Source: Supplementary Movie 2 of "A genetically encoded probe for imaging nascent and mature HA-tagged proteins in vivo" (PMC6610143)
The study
The authors build a single-chain antibody fragment (the "frankenbody", FB) meant to bind the short HA tag inside living cells, and test it on various tagged proteins and cell types.

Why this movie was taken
It tests the probe on a target carrying only one HA tag, at the single-molecule level. A living U2OS cell (human) expresses histone H2B tagged with 1×HA and mCherry, plus FB fused to HaloTag. HaloTag carries the dye TMR, chemically reduced beforehand so that 405 nm light switches it on. Greyscale shows fluorescence under 561 nm excitation, intended to report FB-Halo-TMR. Single panel, inclined (HILO) widefield illumination, one frame every 43.8 ms; this is a 1,000-frame excerpt of 10,000. The printed clock runs from 00:30 to 01:14 (min:s). A 50 ms 405 nm pulse is given every 10 s, stated to start from 44 s, presumably on this clock. Many frames in the file may be repeats. Field 33.28 × 33.28 µm; scale bar 5 µm.

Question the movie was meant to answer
Where does the labelled probe appear in the cell, how do individual spots behave, and how does the signal change over time?

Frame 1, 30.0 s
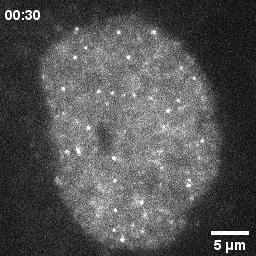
The system is chromatin in the nucleus of a living human cell. H2B is a core histone, and once built into a nucleosome it usually stays for hours, moving only as the chromatin fibre jiggles. Here some H2B carries one HA tag plus mCherry, and the frankenbody should bind that tag non-covalently. The test is whether a single HA tag can hold a probe long enough to be followed. Only a few reduced TMR dyes need to be fluorescent at once; 405 nm pulses, stated to start at 44 s, should reactivate more.

The nucleus is already populated before those pulses: about 30 to 40 compact spots are scattered through it, with almost none in the surrounding cytoplasm. These are probably individual FB-Halo molecules whose dye escaped reduction or re-oxidised. A free protein of about 60 kDa would probably travel around a micrometre in one 44 ms frame and blur, so such sharp spots suggest probes held on chromatin, though one frame cannot show how long. The diffuse nuclear haze may combine mCherry, also excited at 561 nm, with out-of-focus or unbound probe, so it cannot be read as FB alone. One darker pocket is probably a nucleolus, where chromatin is sparse.

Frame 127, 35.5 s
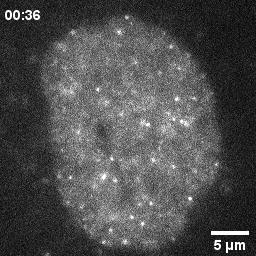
The nucleus now shows two populations of probe: some FB molecules hold their place for seconds while others turn over. Two spots just below the nucleolus-like pocket, and another near the top of the nucleus, recur at nearly the same places throughout these 5.5 s, shifting by no more than about 0.3 µm. That fits FB held on HA-H2B in nucleosomes, jostling with the chromatin fibre, and supports the earlier inference that a single HA tag can hold a probe. A replacement at the same site between sampled times is possible but unlikely for all three.

Many other starting spots have gone, while new ones have appeared elsewhere, leaving the total much the same, so losses and gains nearly balance. H2B normally exchanges slowly, so the losses probably reflect dye bleaching or blinking, FB release, or chromatin moving out of focus. The new spots precede the stated 405 nm pulses, so they probably come from spontaneous dye recovery or fresh binding.

One spot about 1.3 µm outside the left rim also stays still, from 30.2 to 32.7 s, then is lost at once. It is probably held on a cytoplasmic structure, so stillness by itself does not prove chromatin binding.

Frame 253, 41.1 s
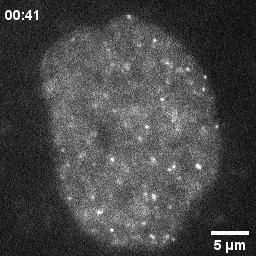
The longest-lived spots now strengthen the case that FB stays on HA-H2B in chromatin for more than five seconds. One beneath the nucleolus-like pocket, one to its lower right and one near the bottom of the nucleus can be followed across the interval, each ending within about 0.2 µm of where it began. A mid-nuclear spot moves about 0.4 µm in the first second, then almost stops, as a tethered molecule might when its chromatin segment shifts. A neighbour fades and reappears at the same place, which could be blinking, a focus change or another probe binding nearby.

Turnover continues around them: the cluster on the right side of the nucleus is lost by about 39 s, while several new spots appear by then and hold position for about 2 s. Fading alone cannot separate FB release from dye bleaching. The spot count stays roughly steady with no burst, consistent with spontaneous dye recovery or fresh binding before the 405 nm pulses.

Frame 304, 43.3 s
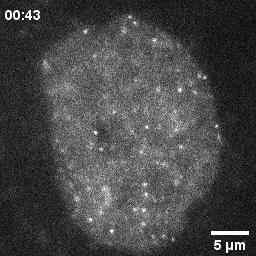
The frankenbody population keeps turning over molecule by molecule. The long-lived probe beneath the nucleolus-like pocket, followed through the last interval, holds a nearly constant brightness until about 41.8 s and then falls to background within 0.1 s, with no fading first. A single all-or-none step is what one dye molecule gives. The H2B itself probably remains in its nucleosome. In other U2OS cells the anti-HA frankenbody on tagged H2B recovers after bleaching with a half-time near 141 s [PMC8893316], and TMR in live cells often stays on for less than a second at a time [PMC11301680]. Losses after seconds are therefore more likely dye bleaching or blinking than FB release. The brightest spot on the right of the nucleus dims over about a second before vanishing, perhaps more than one dye or a drift out of focus.

Other probes stay within about 0.2 µm throughout, including one at mid-nucleus, one near the bottom and two on the right nuclear rim, as expected for chromatin-bound FB. In HeLa cells, nucleosomes at the nuclear periphery move less than those inside [PMC5072619], which may help those at the rim. Replacements keep arriving: one below mid-nucleus appears by 41.8 s and holds for about 1.5 s, while another lights up beside the pocket only at the end, too late to judge binding. Losses slightly outpace gains, leaving a sparse baseline just before the stated first pulse.

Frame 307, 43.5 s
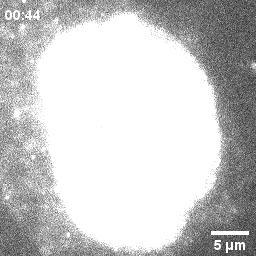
The first 405 nm pulse has evidently arrived: within 0.2 s the whole nucleus goes from a sparse set of probes to saturation. FB binding or import could not fill a nucleus that fast, and its outline has not moved, so the jump is optical rather than a change in chromatin. Probably many reduced TMR dyes are being switched on together, while 405 nm light also excites H2B-mCherry directly. This frame cannot separate the two; emission during the pulse should vanish afterwards, whereas reactivated TMR should persist as new spots.

Saturation hides individual probes, so continued binding cannot be checked here. The last few unsaturated pixels lie at the nucleolus-like pocket, consistent with less chromatin there. Light also rises everywhere outside the nucleus, even far to its right, so much of it is pulse-excited background rather than probe. It rises nearly twice as much to the left of the nucleus, where there are also faint spots. That could mean stronger 405 nm light on that side, or cytoplasm there containing autofluorescent organelles, unbound FB-Halo-TMR or FB on HA-H2B not yet imported. The strong nuclear bias fits labelled H2B, but is not specific to FB.

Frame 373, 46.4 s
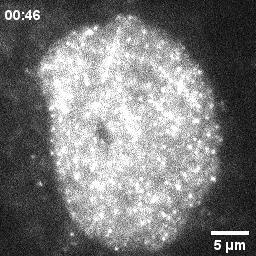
The reactivated molecules are now burning down, and enough nuclear signal outlasts the 50 ms pulse to rule out direct 405 nm-excited emission as the main source. Photoactivated TMR on FB is the likeliest source, although 405 nm can also return some dark mCherry to its fluorescent state, so persistence alone is weaker proof than I suggested. The light outside the nucleus goes in two stages: more than half disappears within 0.1 s, as pulse-excited background should, and the rest fades over seconds alongside the nucleus. That slower part is partly out-of-focus nuclear light, but some is probably activated FB in the cytoplasm, mainly on the left. The nucleus declines over about 3 s into a crowd of compact spots. Bleaching or dark-state entry under 561 nm fits best: FB releasing its tag would blur its light, not extinguish it.

Several probes on the left nuclear rim hold position from 44.9 to 46.4 s, as chromatin-bound FB should; the crowded interior cannot yet be tracked. The nucleolus-like pocket re-emerges with little signal, consistent with sparse H2B there. A bright streak near the top may be a fold in the nuclear envelope with chromatin lining it.

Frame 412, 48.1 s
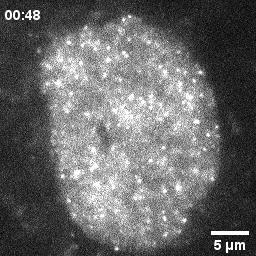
The activated probes are now sparse enough to follow singly across much of the nucleus, and many behave as chromatin-bound FB should. About ten, including several on the right rim, one in the lower right interior and one at the bottom edge, recur within about 0.2 µm over these 1.7 s. Meanwhile the surrounding haze sinks steadily without spreading into the cytoplasm, so continued bleaching or dark-state entry of TMR, with some mCherry, explains the decline better than loss of H2B from chromatin. Most left-rim probes that held position earlier are gone by 48.1 s; dye loss is likelier than FB release after so short a time, though this frame cannot separate them.

The bright streak near the top breaks into separate spots by about 47.3 s, so it was more likely a chance cluster of activated molecules than the envelope fold I suggested. One spot almost 2 µm outside the lower left edge, seen off and on since 44.8 s, stays put and flickers until about 47.9 s, longer than many nuclear probes. Like the still spot outside the left rim before the pulses, it shows that immobility alone does not prove chromatin binding, though the nuclear enrichment supports it.

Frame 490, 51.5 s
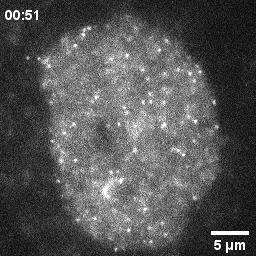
FB-Halo molecules now stand out individually across most of the nucleus, because the activated pool keeps dimming while a subset stays bound. Probes on the upper right rim, farther down that rim and at the bottom edge recur within about 0.2 µm at 51.5 s; the last has held at steady brightness since just after the pulse at 43.5 s, about 8 s. A trio in mid-nucleus keeps its spacing for over 2 s, as expected for tags on neighbouring, slowly jiggling chromatin. The haze sinks without spreading outward, so dye bleaching or dark-state entry still fits best.

One spot just outside the upper left rim behaves differently: it wanders up and down the margin by almost 1 µm until about 49.2 s, then moves about 1.1 µm the other way by 50.3 s and stops there, holding still to 51.5 s. The reversals argue against steady transport. It is probably tethered to a mobile cytoplasmic structure, though two molecules taking turns is possible.

A curved, diffuse patch brightens in the lower left nucleus from about 50.4 s. No pulse is due, so an out-of-focus structure moving over or under the nucleus, or clustered recovering dyes, could explain it; a chromatin rearrangement is not shown.

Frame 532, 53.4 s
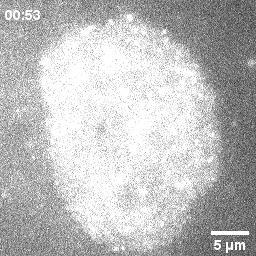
The second 405 nm pulse has evidently refilled the pool of fluorescent molecules: between 53.1 and 53.4 s the nucleus jumps to near saturation, ten seconds after the first burst. This repeat ties the rise to the light rather than to new FB binding, and suggests that a reserve of dark dye remained, mostly reduced TMR and perhaps some dark mCherry. More of the nucleus stays unsaturated than at the first burst, which could mean a shrinking reserve, but the frame may catch a different moment of the pulse. Light outside the nucleus also rises, again more on the left than on the right, and is probably pulse-excited background, so it is not evidence of FB leaving chromatin.

Until then, two probes left of the nucleolus-like pocket and one on the left rim held within about 0.2 µm for 1.6 s, as chromatin-bound FB should. A bright molecule beside the pocket showed only around 51.8 s. The wandering spot outside the upper left rim stayed parked where it had stopped, at steady brightness, until 53.1 s, and then disappeared at once, as a single dye would. The curved patch faded by about 52.8 s, so it was transient, not a lasting chromatin rearrangement.

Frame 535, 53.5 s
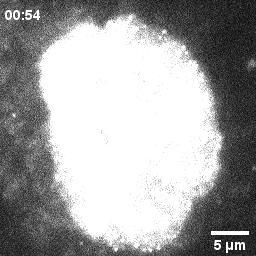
The pulse has now evidently ended, leaving the nucleus filled with molecules that it switched on. Within about 0.1 s the light outside the nucleus drops, even well to its right, while the nucleus brightens to near-complete saturation. Background excited directly by 405 nm should vanish with the pulse; reactivated TMR on FB should persist and, if switched on late in the previous exposure, emit fully only now. Recovered dark mCherry may still contribute.

The previous frame caught the pulse under way, so its unsaturated look says nothing about the dark-dye reserve. At the same delay after the pulse, though, the haze outside the nucleus, which is not saturated, has risen about a tenth to a fifth less than after the first pulse. A small loss from the reserve is therefore possible, while saturation hides the nuclear change itself.

Chromatin itself has not visibly moved. The nucleolus-like pocket keeps a few unsaturated pixels, as does the lower right interior, where H2B may be sparser or less well illuminated. A notch at the top is probably an envelope indentation exposed by better contrast. Faint haze left of the nucleus may include cytoplasmic FB. Single-probe binding cannot be judged until this pool dims.

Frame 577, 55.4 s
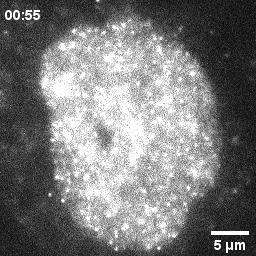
The molecules switched on by the second pulse are now dimming, returning the nucleus within about 2 s from saturation to a crowd of spots over haze. After the first pulse that took about 3 s, and half the nucleus now drops out of saturation in 0.6 s instead of 1.3 s. The nuclear baseline before this pulse was if anything higher, so fewer molecules were probably switched on: the reserve of dark dye is shrinking. Haze left of the nucleus fades too, and nothing spreads outward, so TMR bleaching or dark-state entry, with some mCherry, still explains the loss better than FB leaving chromatin.

A probe on the bottom nuclear edge recurs at the same place throughout, as expected for FB held on HA-H2B; the crowded interior cannot yet be tracked. Faint, fuzzy spots outside the right rim do not keep their places over a few tenths of a second, and are probably FB or other fluorescent material moving in the cytoplasm.

The nucleolus-like pocket reappears first, by 53.8 s, in the same position, as expected for a stable region poor in H2B. A patch beside the upper left rim stays bright while its surroundings dim from about 54.4 s. That region was no brighter than the rest before either pulse, which argues against denser chromatin; stronger 405 nm activation on that side, where the pulse flash was also brighter, or clustered probes fit better.

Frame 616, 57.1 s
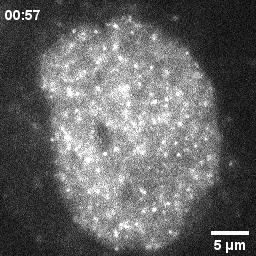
The pool switched on by the second pulse keeps draining, so frankenbody on HA-H2B is again becoming traceable molecule by molecule. The nuclear haze sinks steadily while the cytoplasm gains no light, as expected from TMR, with some mCherry, bleaching or entering dark states while chromatin stays put.

Probes on the upper right rim and the bottom edge each hold position within about 0.2 µm for most of these 1.7 s, consistent with chromatin binding. Two spots at the lower left margin are gone by about 56.3 s, which could be dye loss or release.

The patch beside the upper left rim breaks into streaks and spots and by 57.1 s stands only a few per cent above the rest of the nucleus. That fits extra activated molecules crowded there, which then bleach; their number may still reflect stronger activation on that side.

One spot about 1.5 µm outside the right rim stays still from 55.9 s, so not all the material there moves freely; it may be held on a cytoplasmic structure. The nucleolus-like pocket keeps about 60% of its surroundings' signal, so its sharper look comes from lifting saturation rather than growth.

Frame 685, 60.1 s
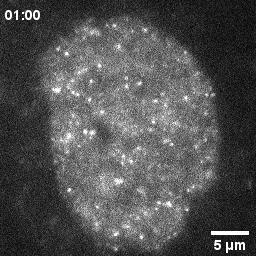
Frankenbody molecules now stand out singly across most of the nucleus, because the pool switched on by the second pulse keeps shrinking while some probes stay bound. The haze falls steadily over these 3 s without spilling into the cytoplasm, still favouring dye bleaching or dark states over FB leaving chromatin.

A probe at the bottom edge recurs within about 0.2 µm throughout, at the place and brightness it has kept since the first pulse at 43.5 s, so this is probably one molecule held for more than 16 s. In the interior, one probe left of the nucleolus-like pocket and another above it hold equally still from 58.6 to 60.1 s, as expected for FB on nucleosomal HA-H2B; a second spot lights up about 0.9 µm from the first by 60.1 s, from dye recovery or fresh binding.

A compact mid-nuclear cluster recurs until 59.6 s, then is largely gone by 60.1 s, probably several dyes going dark. The stationary cytoplasmic spot has also disappeared by 59.6 s. The pocket keeps its place and still gives about 60% of its surroundings' signal, so the share of H2B there is unchanged even as both dim.

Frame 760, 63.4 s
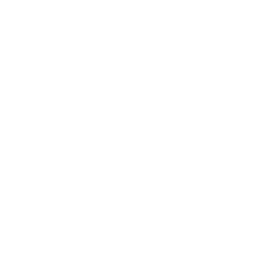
For most of this interval, frankenbody stays on chromatin while the activated pool keeps draining. Two probes just below and to the lower right of the nucleolus-like pocket recur within about 0.1 to 0.2 µm from 60.1 to 62.9 s, among the tightest tracks so far and strong support for FB held on nucleosomal HA-H2B. The bottom-edge probe, steady for about 17 s, goes dark in a single step at 60.6 s. It is the longest track so far, so a single HA tag probably held one probe at least that long. Of the pair left of the pocket, one is gone by 60.7 s; the other stays put until 62.3 s, then is lost by 62.9 s. Another probe in the mid-right nucleus also holds until 62.3 s, then fades. Because neighbours are lost at different times without the chromatin moving, dye loss, or less often FB release, fits better than a focus shift.

At 63.4 s the whole field is saturated, ten seconds after the last burst, so the third 405 nm pulse is probably under way. Light far outside the cell cannot be bound probe; direct pulse background or a recording fault may contribute. Reactivation can be judged only from what persists afterwards.

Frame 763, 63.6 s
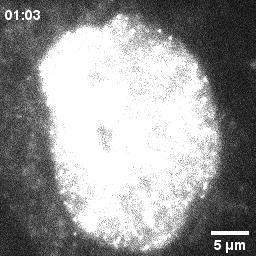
The third pulse has left behind what matters: a nucleus crowded with newly switched-on molecules, most of them probably TMR on frankenbody held at HA-H2B, with some recovered mCherry. The light that filled the whole field at 63.4 s is gone outside the nucleus within 0.2 s, so it was a brief pulse background or recording fault, not probe. FB binding or import could not repopulate the nucleus that quickly.

At this delay only about 60% of the nucleus is saturated, against about 90% after the first two pulses, so the right side and lower nucleus are speckled. A few hundredths of a second in timing cannot explain that much, and the unsaturated haze left of the nucleus has also risen about 30% less than after the first pulse. Each pulse is therefore reactivating fewer molecules, most simply because the reserve of dark dye is being used up.

The brighter left side probably reflects stronger 405 nm activation there, as the earlier pulse flashes were brighter on that side, though a thicker nucleus remains possible. The nucleolus-like pocket and top notch persist, so chromatin shows no gross rearrangement. Faint cytoplasmic haze remains mainly left of the nucleus. Most interior probes are too crowded to test for binding yet.

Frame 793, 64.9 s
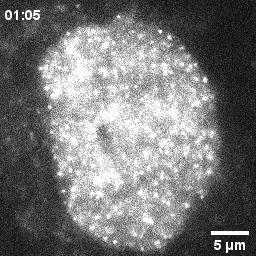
The newly activated pool is emptying quickly: within 1.3 s the nucleus falls from near saturation to a dense crowd of probes over haze, a state it reached only after about 2 s following the second pulse and 3 s following the first. The smaller starting pool explains this better than faster bleaching. Light left of the nucleus fades too and none spreads outward, so bleaching or dark-state entry of TMR, and some mCherry, still fits better than FB leaving chromatin.

As the haze thins, FB at the nuclear margin becomes traceable first. Two probes on the upper right rim, another farther down it and one at the lower right edge stay within about 0.2 µm throughout. A compact pair or cluster in the lower nucleus holds equally still from 64.0 s, as expected for FB on nucleosomal HA-H2B. Spots outside the nucleus do not recur between sampled times, so they are probably moving or blinking.

The upper left region again dims late, as after the second pulse, and is about 12% brighter than the nuclear average. It was not brighter before the first two pulses, so stronger activation on that side fits better than denser chromatin or a thicker nucleus. A second bright area below the nucleolus-like pocket shrinks into a loose cluster, perhaps just crowded activated molecules.

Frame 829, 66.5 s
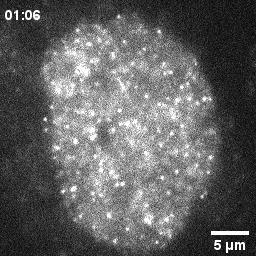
The pool switched on by the third pulse has thinned enough to expose single frankenbody molecules in the nuclear interior. The haze falls steadily over these 1.6 s with no gain outside the nucleus, so dye bleaching or dark states still fit better than FB leaving chromatin.

Probes on the upper right rim, the lower right edge and the bottom edge recur within about 0.2 µm, as does the compact cluster in the lower nucleus, consistent with FB on nucleosomal HA-H2B. A probe in the upper mid-nucleus recurs until 66.2 s and is gone by 66.5 s while its neighbouring cluster stays, pointing to dye loss or FB release rather than a focus shift.

The late-dimming upper left area condenses into one compact, stationary cluster and a looser patch. That suggests several active molecules close together, though locally denser chromatin could contribute. The bright area below the nucleolus-like pocket has resolved into separate spots, supporting the idea of crowded molecules there.

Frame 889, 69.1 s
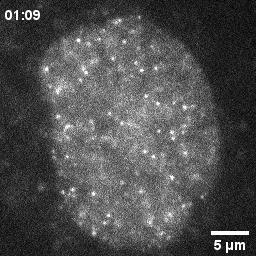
Frankenbody probes are now readable as single molecules even deep in the nucleus, because the activated pool keeps draining while bound ones stay put. Two probes right of mid-nucleus recur within about 0.2 µm over all 2.6 s, and one below them within about 0.3 µm, as expected for FB on nucleosomal HA-H2B. From 67.8 s a nearby pair also keeps its spacing of roughly 0.9 µm. The lower right edge probe has held since 63.6 s, and one on the lower left edge has kept its place and brightness since then too.

Others drop out separately: the probe above the nucleolus-like pocket holds until 68.2 s and is gone by 69.1 s, and those on the upper right rim and bottom edge are also lost. Dye loss is the likelier cause of each, though FB release is possible.

The compact upper left cluster thins into two or three separate spots, favouring crowded molecules over denser chromatin there. A cytoplasmic spot about 3 µm beyond the right rim stays still for about 1 s, from 67.9 to 68.8 s, then vanishes at once, so brief immobility is not unique to chromatin. The haze sinks without spreading outward.

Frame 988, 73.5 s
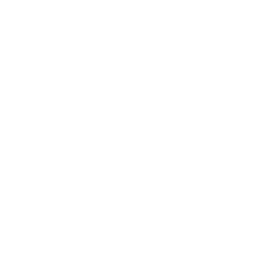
Frankenbody molecules stay on chromatin until another light pulse hides everything. A probe below and to the right of the nucleolus-like pocket holds within about 0.3 µm from 69.1 to 72.7 s, while its neighbour about 1.3 µm away is lost by 70.6 s. Another just left of the pocket holds within about 0.2 µm from 69.8 s, as expected for FB on nucleosomal HA-H2B. The lower left edge probe keeps its place and brightness too, now for almost 10 s. A probe in the upper mid-nucleus lasts until 71.3 s, then is gone while nearby ones stay, so individual dye loss or FB release fits better than a focus shift.

The nucleolus-like pocket keeps much the same fraction of its surroundings' signal as before, as a stable region poor in H2B should. One spot more than 1 µm outside the left rim stays still from about 71.1 to 72.3 s, flickering once, so at least some cytoplasmic material is held in place for about as long as many nuclear probes are seen.

At 73.5 s the entire field saturates, ten seconds after the third burst, so a fourth 405 nm pulse is probably under way. Light far beyond the cell cannot be bound probe, and this frame alone cannot show reactivation.

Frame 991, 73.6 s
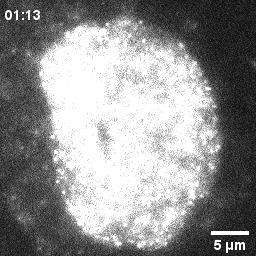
The fourth 405 nm pulse has refilled the nucleus with fluorescent molecules, probably mostly TMR on frankenbody held at HA-H2B, plus some recovered mCherry. Within about 0.1 s the light outside drops to faint haze while the nucleus stays near saturation, so the lasting signal is nuclear. Because the whole-field flash has now occurred twice, ten seconds apart, pulse background fits better than a recording fault.

Only about 45% of the nucleus is fully saturated, against about 90, 87 and 60% at the same delay after the first three pulses. The haze outside, which is never clipped at this stage, has also risen about 35 to 50% less than after the first pulse. The reserve of dark dye is therefore shrinking pulse by pulse, although clipping still prevents an exact figure for the nucleus.

The upper left region is brightest again, as after earlier pulses. Chance crowding explains this recurrence poorly. The region was not brighter before the first two pulses, while the pulse flash itself was stronger on the left, so uneven 405 nm activation fits better than extra chromatin in the light path.

The nucleolus-like pocket keeps its place, so chromatin shows no gross rearrangement. Single-probe binding cannot be judged in this crowd, and the faint cytoplasmic spots on the left could be unbound FB, FB on unimported HA-H2B or autofluorescence.

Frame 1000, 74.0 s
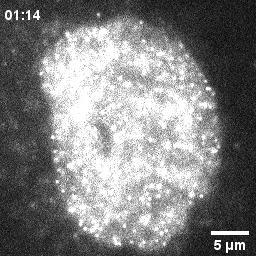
The newly switched-on pool is already draining: in about 0.4 s the nucleus falls from near saturation to a dense crowd of spots over haze, the fastest return yet, as a smaller reactivated pool should give. Cytoplasmic haze on the left also weakens and none spreads outward, so TMR on frankenbody, with some mCherry, is probably bleaching or entering dark states; FB release alone would blur the light but not remove it.

Probes at the nuclear margin are again the first to become traceable. One on the upper right rim, another farther down it and several along the left edge recur within about 0.2 µm, consistent with FB on nucleosomal HA-H2B, though 0.4 s is a weak test of binding. A spot just outside the top of the nucleus appears only at the end, so its mobility is unknown.

The nucleolus-like pocket sharpens in place, probably because the surrounding signal is no longer saturated. The upper left region speckles too, leaving a brighter patch nearer the pocket; it remains about 10% above the nuclear average, again as stronger activation on that side would give.

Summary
Histone H2B carrying one HA tag sits in nucleosomes, and the frankenbody (FB) should bind that tag, placing a TMR dye on chromatin. At 30.0 s the nucleus already held about 40 compact spots, probably single FB molecules with spontaneously active dyes. Several stayed within about 0.2–0.3 µm for more than 5 s, while others vanished and new ones appeared, leaving a sparse baseline by 43.3 s. Bursts at 43.5, 53.4, 63.4 and 73.5 s, spaced like the 405 nm pulses, filled the nucleus faster than binding or import could. Each burst reactivated less than the one before: one sample after the pulse about 90, 87, 60 and 45% of the nucleus was saturated, so the dark-dye reserve was probably running down. After the first three, crowded spots emerged in about 3, 2 and 1.4 s, and the remaining excess then decayed with a time constant near 4 s. No light spread outward, so dye bleaching or dark states, with some mCherry, explain the decline better than FB leaving chromatin. The nuclear outline and nucleolus-like pocket kept their places. At 74.0 s the fourth pool was draining.

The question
The movie answers partly. Location is clear: the signal is overwhelmingly nuclear, and the nucleolus-like pocket gives only about 60% of its surroundings' signal throughout, as expected for H2B-bound FB. In the same paper's zebrafish movies, FB-GFP gathers in nuclei when HA-H2B is present and spreads evenly through cells when it is not, which supports specificity. Spot behaviour is fairly clear: many spots hold position for seconds, best seen between pulses (30–43, 48–53, 57–63, 66–73 s). Most of those that could be checked then go dark abruptly, as single dyes do. One at the bottom edge held steady for about 17 s and ended in one step at 60.6 s. The time course is clear: sparse, refilled every ten seconds by shrinking amounts, then draining. Identity and binding lifetime remain unproven: H2B-mCherry is also excited at 561 nm, no U2OS cell without HA is shown, and this movie alone cannot separate dye loss from FB release. Elsewhere, anti-HA FB on tagged H2B recovers after bleaching with a half-time near 141 s [PMC8893316] and TMR often stays on for under a second [PMC11301680], so dye loss probably ends most tracks and the visible durations are lower limits on binding.

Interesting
First, the upper left nucleus is brightest and dims late after the pulses (55.4, 64.9, 74.0 s), yet was no brighter than the rest before the first two. The pulse flash outside the nucleus was also stronger on the left. Uneven 405 nm activation therefore fits better than denser or thicker chromatin, though cytoplasm on that side could add to the flash. A dye-only slide under the same pulse, a DNA stain and rotating the sample would separate them.

Second, some spots outside the nucleus stay still for about 1 to 3 s (30.2–32.7, 44.8–47.9, 55.7–58.9, 67.9–68.8, 71.1–72.3 s). One wandered about 1 µm along the nuclear margin, stopped at 50.3 s and stayed until 53.1 s. They could be FB on unimported HA-H2B, FB on organelles, or autofluorescence. Confidence is low, but they show that stillness alone does not prove chromatin binding; imaging cells without HA or without TMR, with organelle markers, would help.

Third, new stationary spots appeared before the first pulse (30–43 s). They could be spontaneous dye recovery or active FB binding a free tag. Turnover is clear, its cause is not. Varying 561 nm power and frame interval would separate dye loss from release; fixed cells would show whether appearances persist without FB exchange.

